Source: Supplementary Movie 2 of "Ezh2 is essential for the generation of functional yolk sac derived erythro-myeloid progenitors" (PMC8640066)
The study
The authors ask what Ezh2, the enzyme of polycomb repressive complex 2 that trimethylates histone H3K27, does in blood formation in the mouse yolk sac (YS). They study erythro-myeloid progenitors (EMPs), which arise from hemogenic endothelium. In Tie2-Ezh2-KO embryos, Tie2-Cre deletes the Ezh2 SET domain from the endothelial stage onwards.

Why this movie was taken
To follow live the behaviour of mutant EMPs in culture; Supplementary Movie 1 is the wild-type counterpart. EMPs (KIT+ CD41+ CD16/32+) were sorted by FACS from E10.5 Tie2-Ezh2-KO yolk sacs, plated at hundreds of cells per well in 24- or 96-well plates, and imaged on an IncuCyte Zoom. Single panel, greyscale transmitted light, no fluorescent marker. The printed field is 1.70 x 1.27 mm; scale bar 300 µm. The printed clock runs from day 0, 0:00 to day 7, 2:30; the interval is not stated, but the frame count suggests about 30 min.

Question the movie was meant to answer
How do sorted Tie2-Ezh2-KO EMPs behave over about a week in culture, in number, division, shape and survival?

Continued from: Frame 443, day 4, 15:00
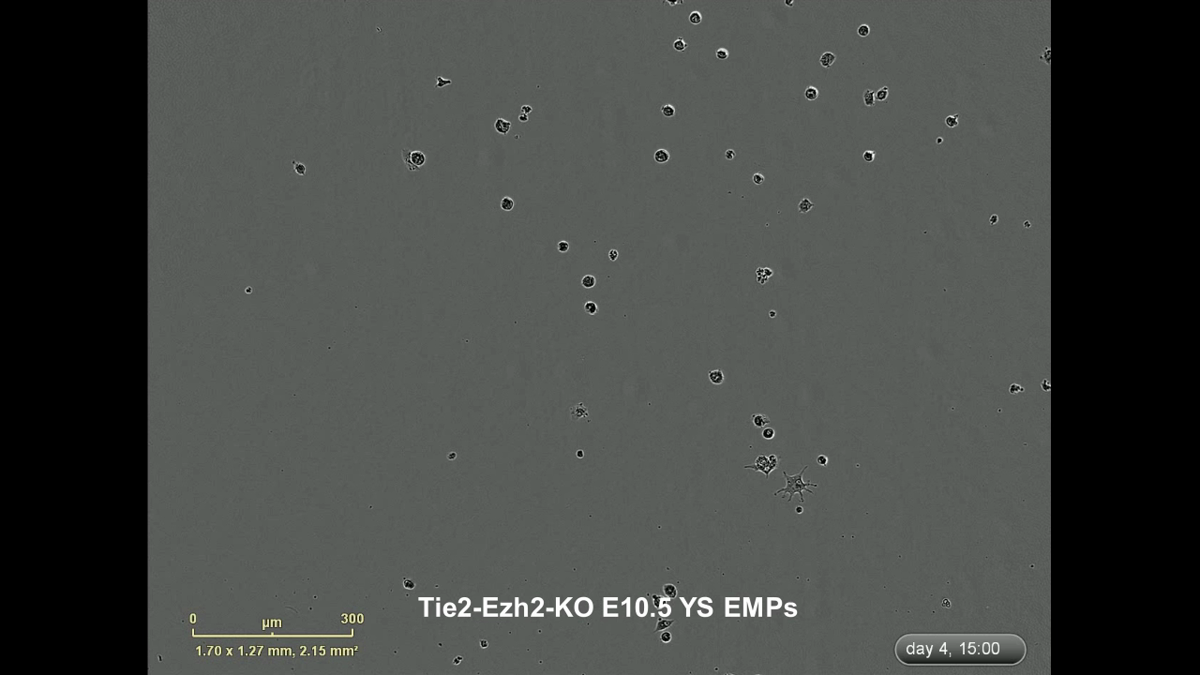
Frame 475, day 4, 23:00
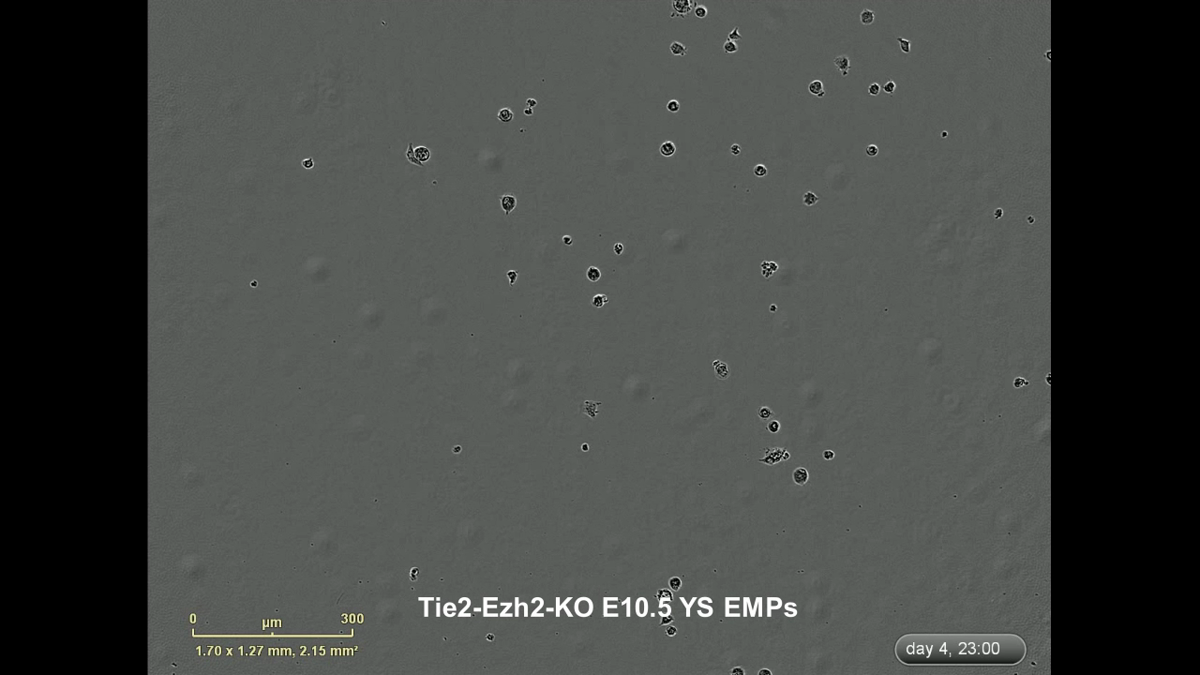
The mutant EMP culture remains at about 50 bodies without a clear division, and its survivors keep crawling, reshaping and probably clearing debris. The stellate cell of the lower-right group still has its arms out when the last remnant of the cluster lies at the tip of one of them at 17:30; by 18:00 the remnant is no longer separate. Only then does the cell draw in its arms, and it is round and undivided by 23:00. Arm contact, disappearance and retraction, following the earlier loss of fragments at the same cell, strengthen a phagocytic, macrophage-like reading, although attachment or detachment remains possible.

The branched cell apparently crawls past the large round cell and wanders over 200 µm further, so motility persists.

Stress or late maturation now reaches cells that had long stayed round: the upper-left round cell gains a ragged, tailed edge, the lower of two central cells gains side lobes, and another becomes lobed from 21:30, probably by spreading or blebbing. A third central cell shrinks and may be dying. One upper round cell gains a ragged neighbour at 23:00, a daughter or a migrant.

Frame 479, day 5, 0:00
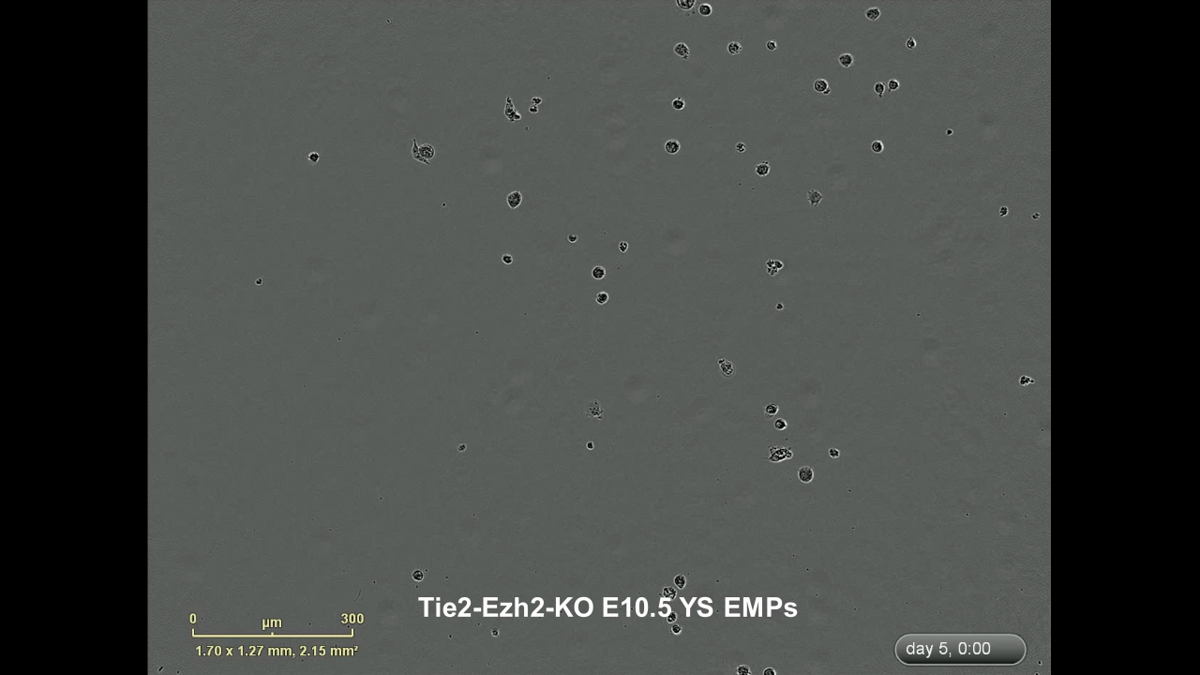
The mutant EMP culture shows no clear division over this hour, and its living cells are switching adhesion state within 30 minutes in both directions. The round cell beside the upper-left doublet is still compact at 23:30, then stretches into a tapered spindle by day 5, 0:00. Meanwhile the tailed cell below it smooths into an oval, and a ragged cell and a small tailed one elsewhere round up without splitting. Such opposite changes suggest actin and integrin turnover set cell by cell, consistent with macrophage-like behaviour, although shape cannot fix lineage.

The lower of the two central cells retracts its side lobes and becomes smooth and round, so what I read as possible apoptotic blebbing there was more likely reversible membrane activity. The ragged neighbour of the upper round cell crawls roughly 65 µm away and rounds up, which makes a passing migrant more plausible than a newborn daughter. The berry-like mass persists almost unchanged.

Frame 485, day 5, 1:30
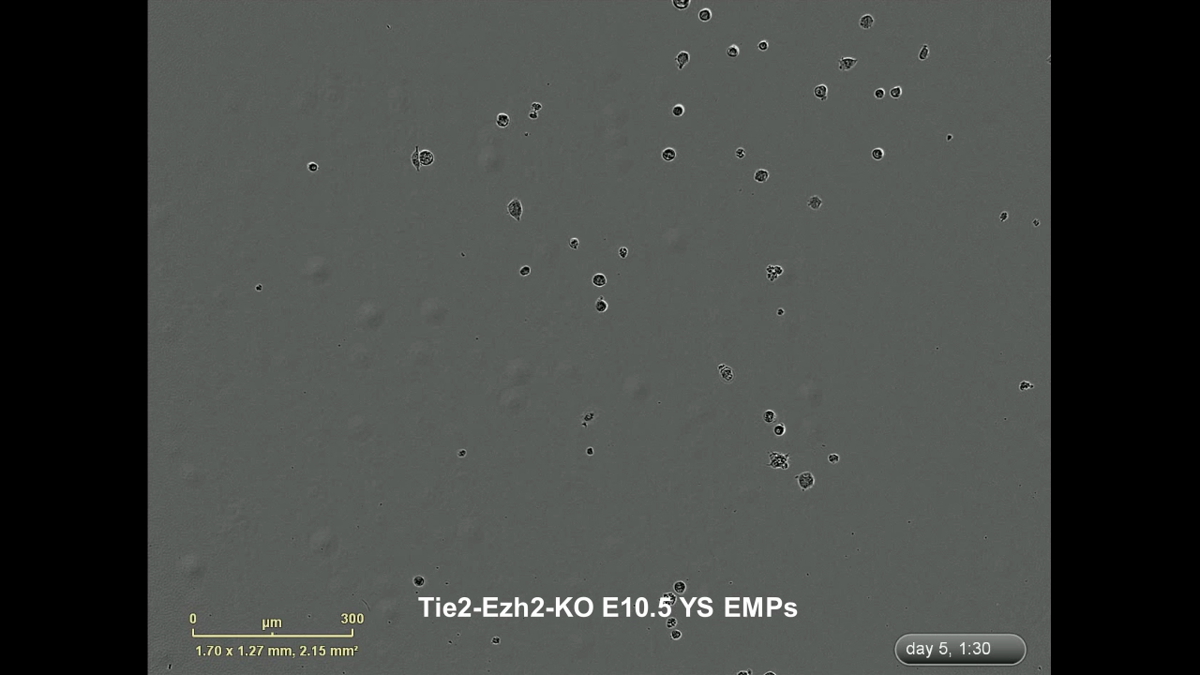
The mutant EMP culture still shows no clear division, and its living cells keep resetting adhesion and shape. The spindle beside the upper-left doublet rounds by 0:30, gains a thin fringe at 1:00 and is compact again by 1:30, undivided, while the oval cell below it flattens and then tapers. A round-to-ragged cell near the upper edge reverses just as fast. The flat spiky cell left of the lower-right group becomes triangular at 1:00, then abruptly contracts to a narrow body with a small trailing piece, either rear retraction or early fragmentation.

Small size alone does not mean death: one small central body moves about 60 µm by 1:00 and partly returns, while another elongates and shortens beside stationary neighbours, so some are probably living, motile cells.

The lower central cell regrows shifting side lobes, so its smoothing was temporary; repeated blebbing could reflect cortical contractility or stress. The large upper-left cell's tail now looks like a separate spindle cell pressed against it.

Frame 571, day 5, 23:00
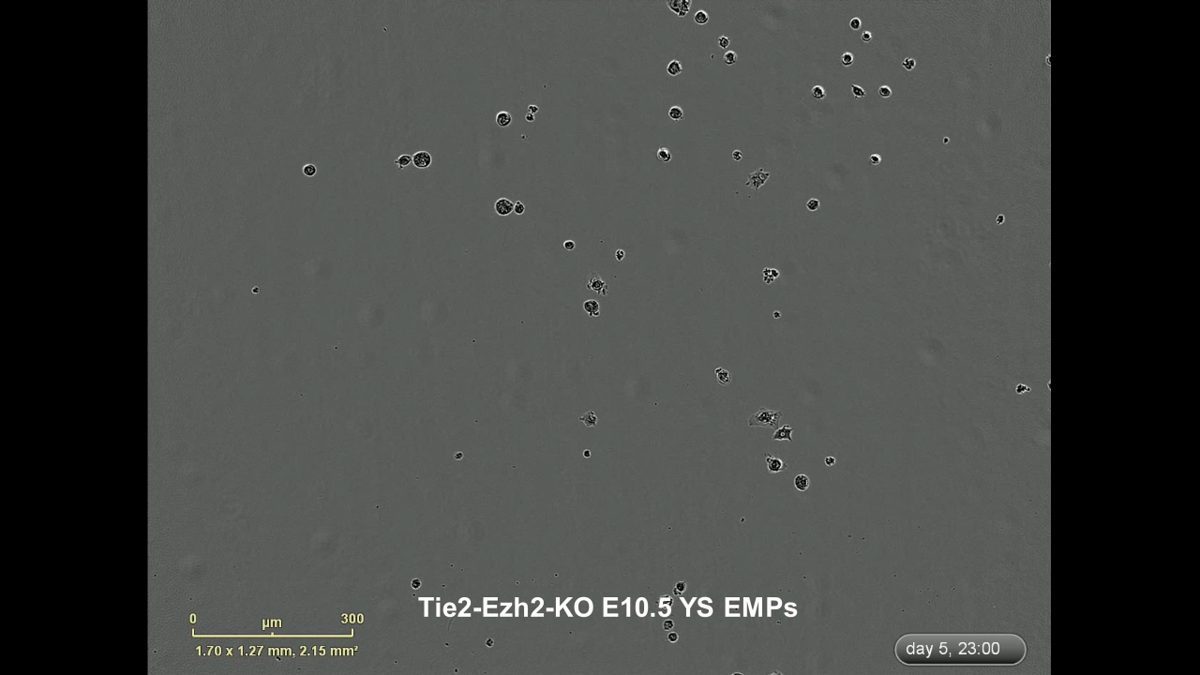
The mutant EMP culture stays at slightly under 50 bodies, but at least one survivor still divides. A round cell near the top edge, single and undivided through the preceding hours, becomes two-lobed at day 5, 8:30 and two equal, smaller cells at 9:00; the sisters stay apart and roughen independently to 23:00. The capacity for cytokinesis therefore persists in a minority, days after net growth stopped.

Meanwhile more long-round cells become adherent. The round pair in the lower-right group, undivided since day 4, stays compact until about 15:30; the lower cell then tapers, and by 23:00 both are flat, the upper about 60 µm across. The upper of the two central cells turns ragged by 19:30, and a round cell farther up spreads by 8:30 and remains spread for over 14 hours. Delayed, asynchronous macrophage-like maturation fits, although stress on plastic remains possible.

Lobing alone is not division: another upper round cell is two-lobed at 12:30 and 19:30 but single by 23:00. The oval cell below the upper-left doublet gains a small partner, probably the motile body that vanished nearby. Another round cell shrinks and stays small, possibly dying. The berry-like mass persists, arguing against rapid apoptotic disintegration.

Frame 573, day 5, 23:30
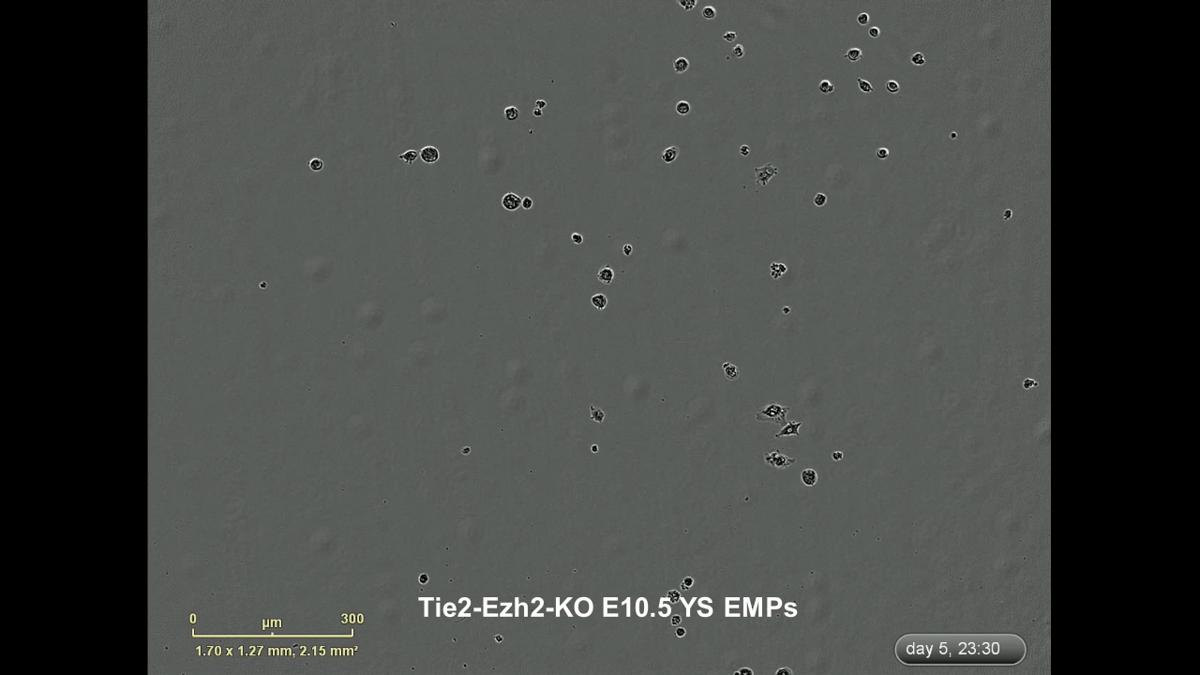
The mutant EMP culture gains no cells and shows no division in this half hour, but adhesion is again being reset cell by cell, in both directions. In the lower-right group, the rounded, lobed cell below the two flat ones spreads into a ragged, elongated body nearly 60 µm long, while the smaller flat cell draws out into tapered arms. Over the same 30 minutes, the upper of the two central cells pulls in its ragged skirt and becomes compact, and its lower neighbour loses its side lobe.

Because neighbours change in opposite ways, local actin and integrin turnover is likelier than a shared shift in medium or temperature, and it fits macrophage-like behaviour without fixing lineage. I counted that upper central cell's raggedness as delayed maturation, but its quick reversal makes it weak evidence for a lasting change. The larger flat cell and the spread cell farther up stay flat, so adhesion is more stable in some cells. The berry-like mass is unchanged.

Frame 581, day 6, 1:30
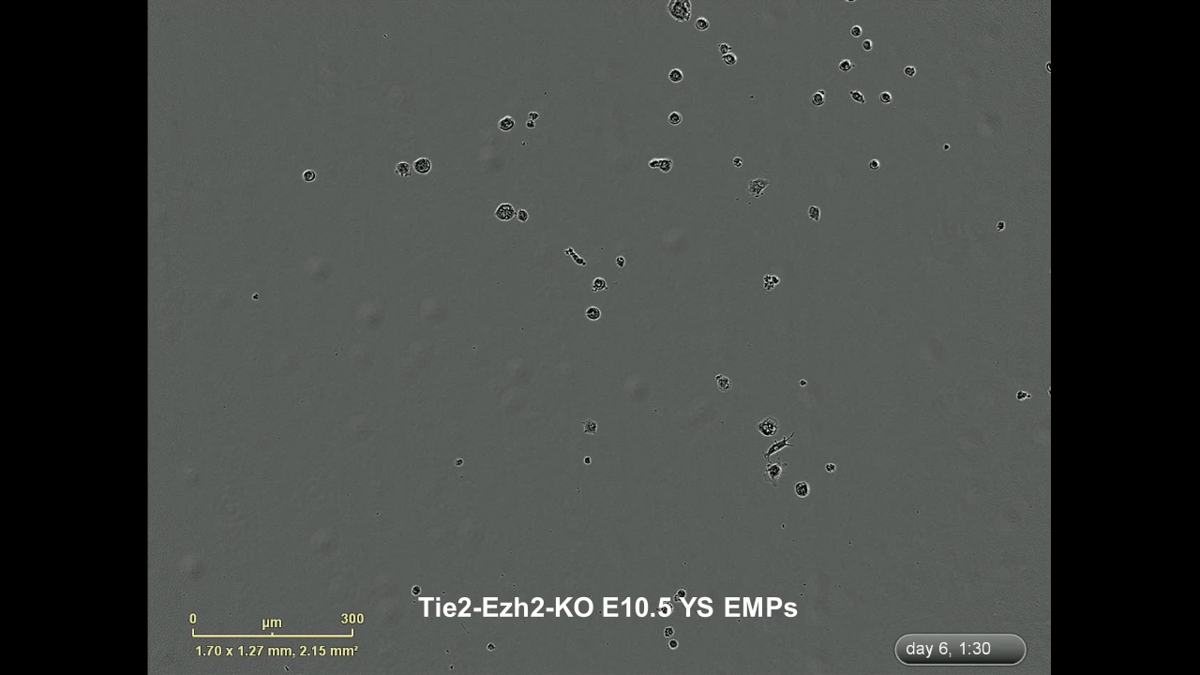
The mutant EMP culture gains no clear new cells over these two hours, while its living cells keep remodelling. A small round cell above the two central cells bends by day 6, 0:30, then draws out into a beaded chain about 45 µm long by 1:30. Beading suggests apoptotic fragmentation with membrane strings, but proplatelet-like extension or a squeezed, crawling cell is possible, since fragments have not separated. A rounder cell farther up grows a side arm by 0:30 and is two-lobed at 1:30; earlier lobing there resolved undivided, so polarisation is as likely as division.

In the lower-right group, the large flat cell I called more stable rounds up after 0:30, so its adhesion was also reversible. Its neighbour narrows into a spindle nearly 70 µm long, and the ragged cell below contracts, fitting continued actin and adhesion turnover. The spread cell farther up stays flat.

One small body travels over 100 µm past the unmoving berry-like mass, by crawling or drift.

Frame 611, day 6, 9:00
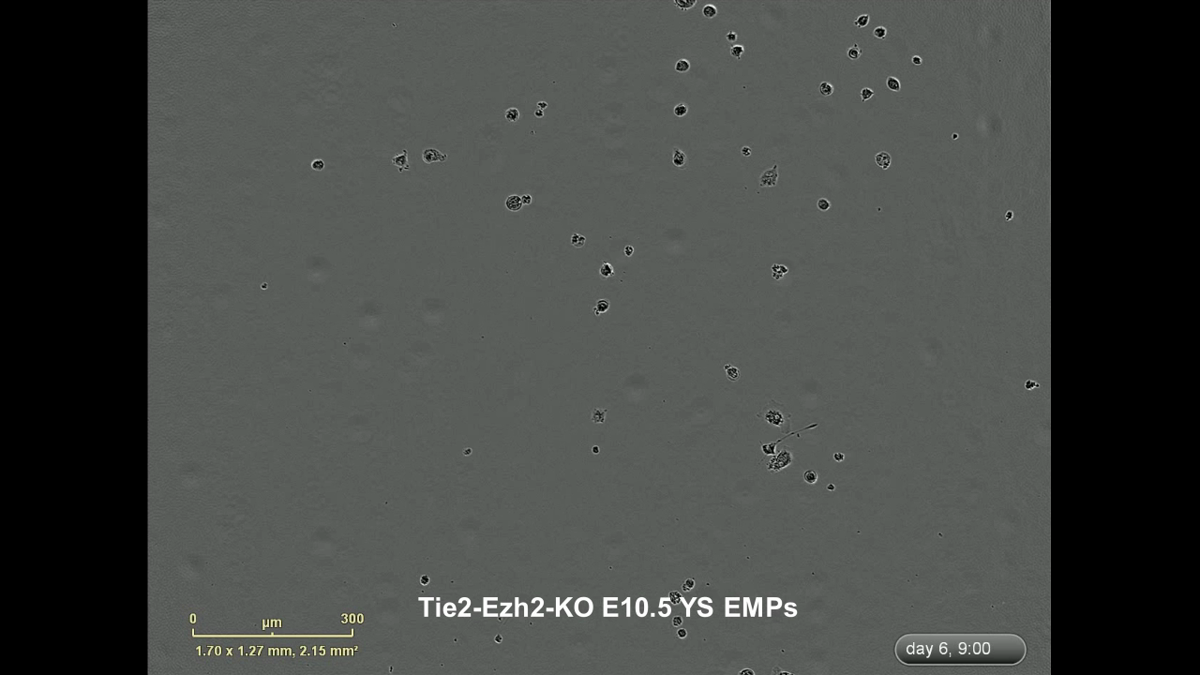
The mutant EMP culture shows no division in this interval, with slightly under 50 bodies, and two shapes that hinted at division or fragmentation resolve without either. The two-lobed cell is a dumbbell at 2:30, rounds, elongates again and is a single irregular cell by 4:00 and compact at 9:00, so its constriction was probably cortical contraction or polarisation. The beaded chain pulls together by 2:30 and by 9:00 is a rounded, pale body holding a few dark lobes. Because no pieces separate, proplatelet-like shedding now seems less likely, and a blebbing, dying cell more so. The lower central cell likewise elongates at 6:30, then rounds undivided.

In the lower-right group, the spindle cell grows branched by 5:30, then its body moves back against the ragged neighbour, leaving a thin process drawn out to roughly 100 µm. The large cell above respreads a thin fringe, and the upper-left pair becomes spiky and tailed. Sustained actin and adhesion remodelling fits macrophage-like behaviour, but does not fix lineage.

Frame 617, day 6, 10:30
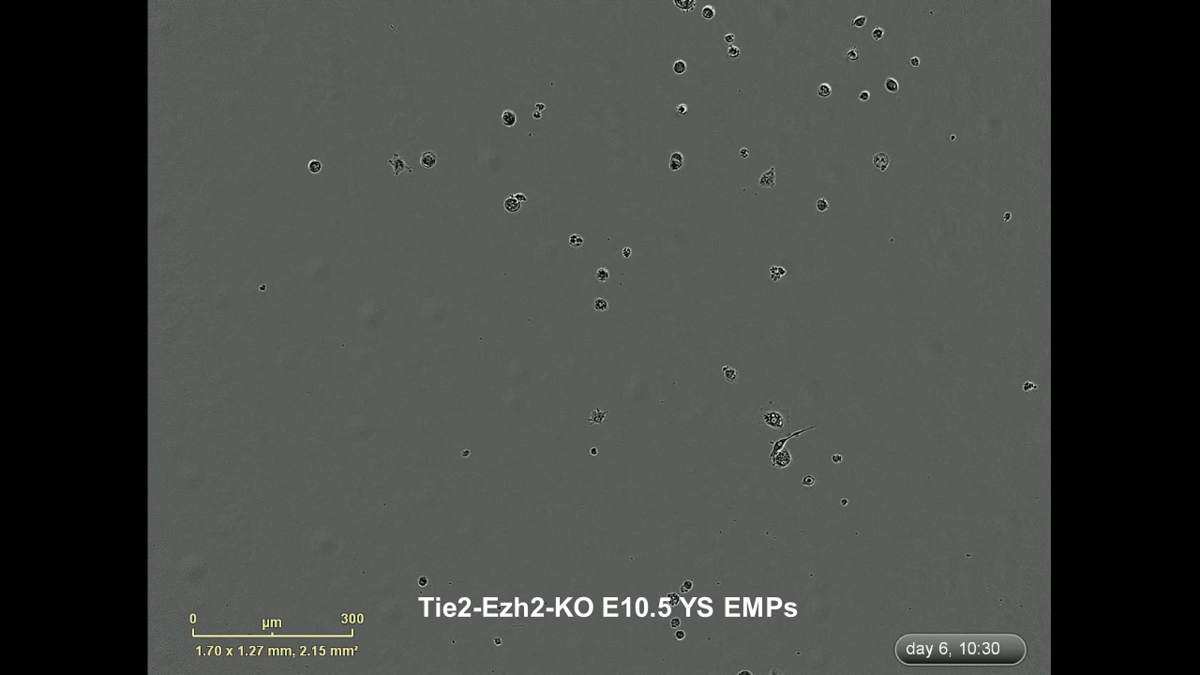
The mutant EMP culture gains no cells and shows no completed division over these 90 minutes. One upper round cell shrinks by 10:00 and is a small, bright body by 10:30. It made the same contraction at 7:00 and had regained its size an hour later, so this is more likely another cycle of cortical contraction or partial detachment than death. The cell just below elongates, extends a knob at 10:00 and is two-lobed by 10:30; division is possible, but similar lobing earlier resolved into one cell.

In the lower-right group, the cell with the long process moves its body about 20 µm to the process side between 10:00 and 10:30, becoming a continuous spindle, while its ragged neighbour rounds. The body is probably being pulled along an anchored process by actomyosin contraction, so the earlier thinning was migration rather than fragmentation. In the upper-left pair, the tailed cell rounds by 9:30 as its neighbour later respreads. Such uncoordinated adhesion turnover still fits macrophage-like behaviour.

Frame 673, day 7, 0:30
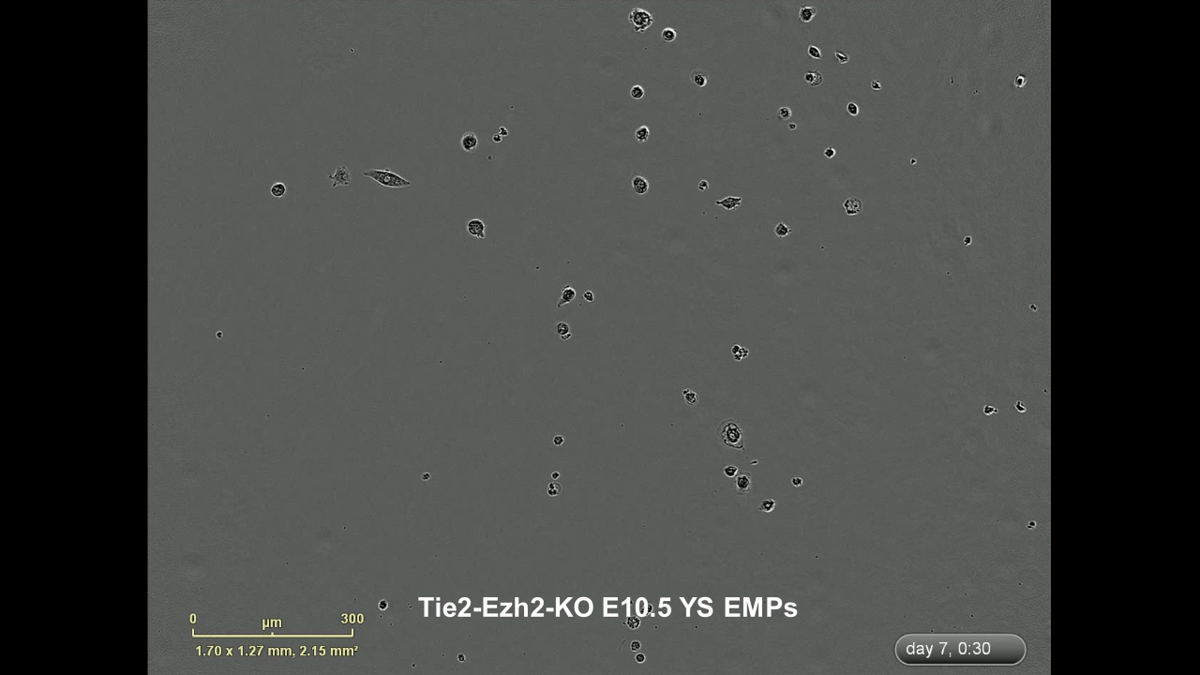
The mutant EMP culture gains no cells, with slightly under 50 bodies, while some survivors prove resilient and others fail. The upper cell that condensed at 10:30 is full-sized again by 11:00 and keeps cycling between small and large, so it was contracting. The two-lobed cell below it is single again at 11:00 and repeats such lobing without dividing.

A cell in the upper right fails differently: from 12:30 a pale, round blister swells from its side to nearly 40 µm by 16:30, then turns granular and persists. Membrane ballooning of this kind suggests necrotic swelling.

The pale cluster derived from the beaded chain leaves its place after 16:30 and moves steadily down the field, nearly 400 µm by 23:00. Between 23:00 and 23:30 the long-fixed berry-like mass and a small body beside the central pair set off in the same direction, the mass covering about 100 µm by 0:30. Shared direction favours drift of loosened, probably dead bodies over crawling.

In the upper-left pair, the round cell spreads by 17:30 into a spindle held for seven hours. In the lower-right group, the cell with the long process rounds after 23:30, leaving a small retraction remnant, while its larger neighbour stays flat and vacuolated.

